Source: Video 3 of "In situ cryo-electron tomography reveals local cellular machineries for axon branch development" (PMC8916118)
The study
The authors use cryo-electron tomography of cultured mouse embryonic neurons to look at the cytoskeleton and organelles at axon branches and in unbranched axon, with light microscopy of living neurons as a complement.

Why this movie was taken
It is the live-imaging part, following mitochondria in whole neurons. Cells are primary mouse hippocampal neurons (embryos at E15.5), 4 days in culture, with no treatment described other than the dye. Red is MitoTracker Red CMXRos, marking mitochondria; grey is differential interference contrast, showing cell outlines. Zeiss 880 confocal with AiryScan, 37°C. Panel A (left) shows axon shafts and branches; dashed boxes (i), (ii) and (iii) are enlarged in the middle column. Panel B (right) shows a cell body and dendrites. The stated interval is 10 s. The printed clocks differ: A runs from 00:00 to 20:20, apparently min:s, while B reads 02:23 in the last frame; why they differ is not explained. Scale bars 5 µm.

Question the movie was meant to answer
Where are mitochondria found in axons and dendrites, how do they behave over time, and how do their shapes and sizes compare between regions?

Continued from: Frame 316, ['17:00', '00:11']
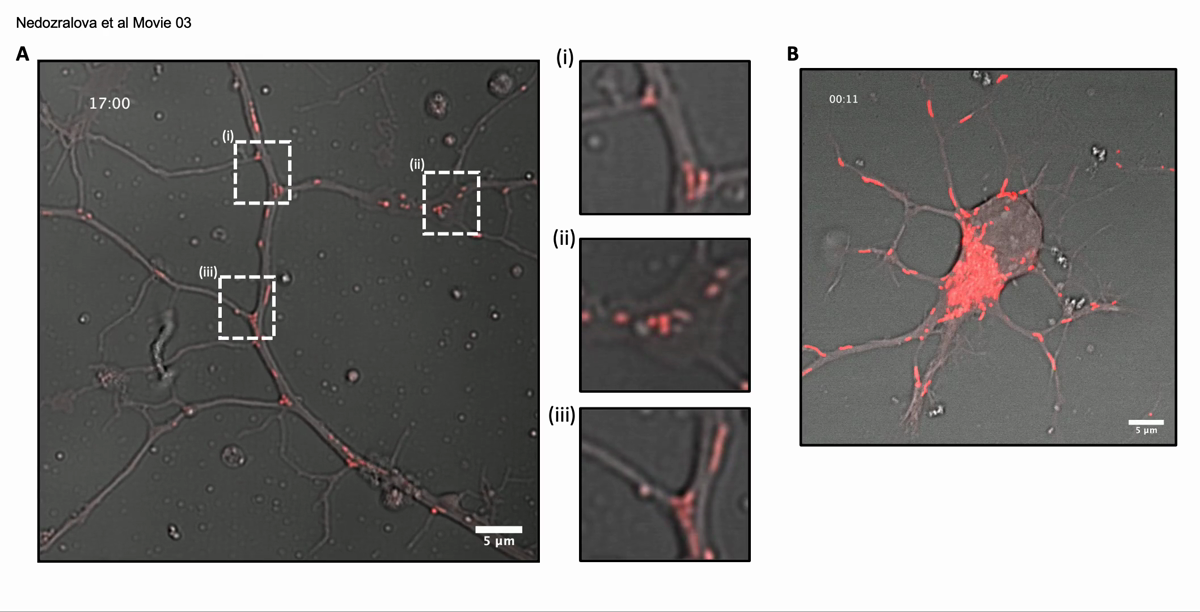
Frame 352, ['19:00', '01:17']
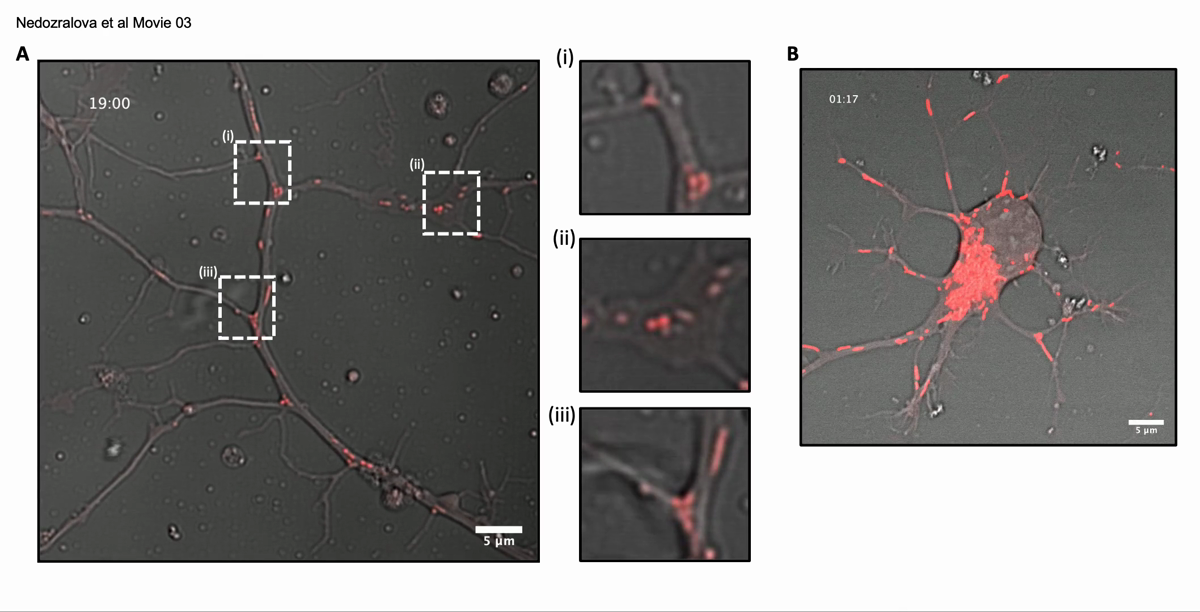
The axon keeps (i)–(iii) stocked for another 120 s, so these sites have stayed occupied for nineteen minutes. Within the lower group in (i), the two near-parallel arms draw into a compact, ring-like cluster over successive steps. Organelles pivoting or bending on loose tethers would explain this, though contact and fusion cannot be told apart. In (ii) the inner pieces stay bright and the outer arm faint, while the body that crossed the cluster rests just past it and moves off toward the main shaft after about 18:20. It stops and starts as cargo on microtubules would, whereas the mitochondria beside it stay. The long profile in (iii) barely changes, so the shaft retains mitochondria as well as the branch points.

The soma is replaying its early minutes, which show the edge remodelling around slower organelles. Below the cell body, the process tip is narrow until about 00:33, then spreads thin, filopodium-like spikes sideways by 00:55, while the few mitochondria behind it stay in the shaft. Actin assembly probably drives this spread, and it needs no visible mitochondrial arrival. In the neighbouring long process, rods keep changing position between 11 s steps, consistent with motor transport.

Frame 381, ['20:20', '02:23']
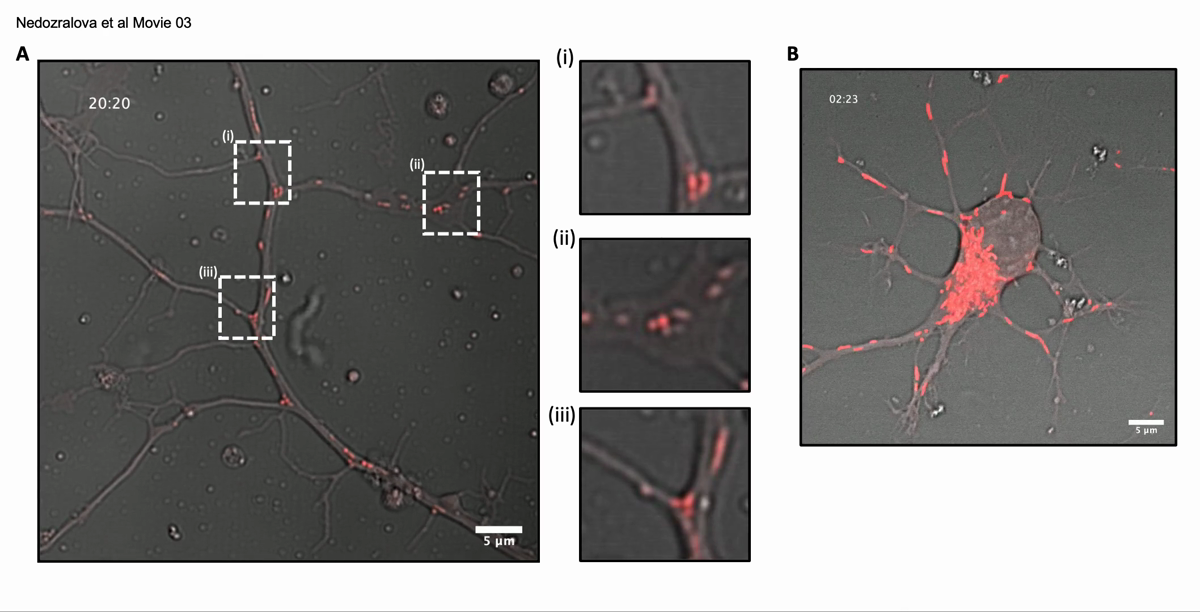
The axon ends the recording with (i)–(iii) still occupied after more than twenty minutes. Its mitochondria pivot locally, and the group in (iii) becomes more compact at the junction, while (i) and (ii) barely change. Rods in the shaft stay too, so the movie supports lasting residence at branch points but not retention unique to them. Another refractile particle without MitoTracker appears at (iii) by 20:10, beside the long profile. If it is an endosome or lysosome rather than drifting debris, the microtubule tracks beside these mitochondria are still open to other cargo. The side processes that joined neighbours early on, beside the mitochondria left of (iii) and beyond (ii), are still in place.

The soma replay again shows mobility differing between processes. In the long, thick process, a small rod lies beside a parked one at 01:50 and is in the lower arm of the outer fork by 02:01. It is slightly closer to the fork at 02:12, and at 02:23 the arm is empty except at the field edge while a similar rod lies 5–6 µm closer to the soma. If this is the same mitochondrion, it reversed and ran inward at about 0.5 µm/s. Nearby dendritic rods mostly hold while filopodia remodel. Axonal mitochondria remain mostly short, and dendrites include longer rods, though overlap in the soma prevents comparison there.

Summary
These neurons supply their processes by combining brief mitochondrial transport with long residence. In the axon, mitochondria occupied branch points (i)–(iii) from 00:00 to 20:20, pivoting and regrouping without dispersing. Shaft mitochondria mostly stayed too: 29 of 34 starting profiles still had one within 1 µm at the end, so retention, probably by tethers or disengaged motors, dominated throughout. Cluster (ii) parted into two pieces and closed again (07:20–08:20), so it holds several touching organelles. Bodies without MitoTracker moved past (ii) and (iii) while the mitochondria stayed. Two thin side processes grew from stubs with mitochondria at their bases and joined neighbours.

The soma recording lasts only 04:24 and then replays. Within it, a dense mass persisted beside the nucleus while some mitochondria travelled: one ran about 5 µm outward between 00:44 and 00:55, another ran inward to a junction by 02:01, and another entered the upper left dendrite and then parked. In the long upper process, two mitochondria met by 02:12 and crept outward together. In the lower right dendrite one rod halved in length by 02:34. Filopodia spread and withdrew within tens of seconds. Fading MitoTracker in the axon probably reflects bleaching, although focus change or gradual depolarisation is not excluded.

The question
Partly answered. Axonal mitochondria occupy shafts and many branch points, usually as short, separate rods of about 1–2 µm (A, 00:00), and persist at the marked branches through 09:00, 14:20 and 20:20. Dendrites contain rods in their shafts and near branches, several of them 2–4 µm long, while the soma holds a crowded mass (B, 00:00). Dendritic mobility ranges from parked to creeping to fast runs in both directions (B, 00:44–03:40). The shorter axonal form agrees with cortical neurons, where fission limits axonal mitochondrial length (PMC6258764). The movie does not show that branches retain mitochondria better than shafts. Overlap prevents sizing in the soma, fusion and contact look alike, and unequal recording lengths and few cells limit the comparison.

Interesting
1. Side processes lengthened beside resident mitochondria on the side branch of (iii) (00:40–01:40, about 5 µm/min at first) and beyond (ii) (04:00–05:00). The growth is clear; a role for the mitochondria is not. In cortical axons mitochondria support branch stabilisation rather than initiation (PMC10958033). Displacing mitochondria optogenetically, with sparse membrane and actin labelling, would test whether these outgrowths start or last without them.

2. Two mitochondria crept outward together at under 0.1 µm/s, then one sat apart at 03:40. They may be tethered or pulled by opposing motors; stable fusion is unlikely. The rod that halved after touching its neighbour (02:12–02:34) may be fission or exchange. Photoactivating one matrix would reveal content mixing, and imaging TRAK adaptors could identify engaged motors.

3. Axonal mitochondria changed differently by place: those above (i) and in (ii) look more beaded by 14:20, the long profile in (iii) became smoother by 06:20, and one arm of (ii) dimmed by 16:00 while its neighbour did not. General fission does not fit; focus, crowding by passing bodies or loss of potential in single organelles might. Confidence is low. A potential-independent matrix label, lower light doses and Drp1 inhibition would separate these.

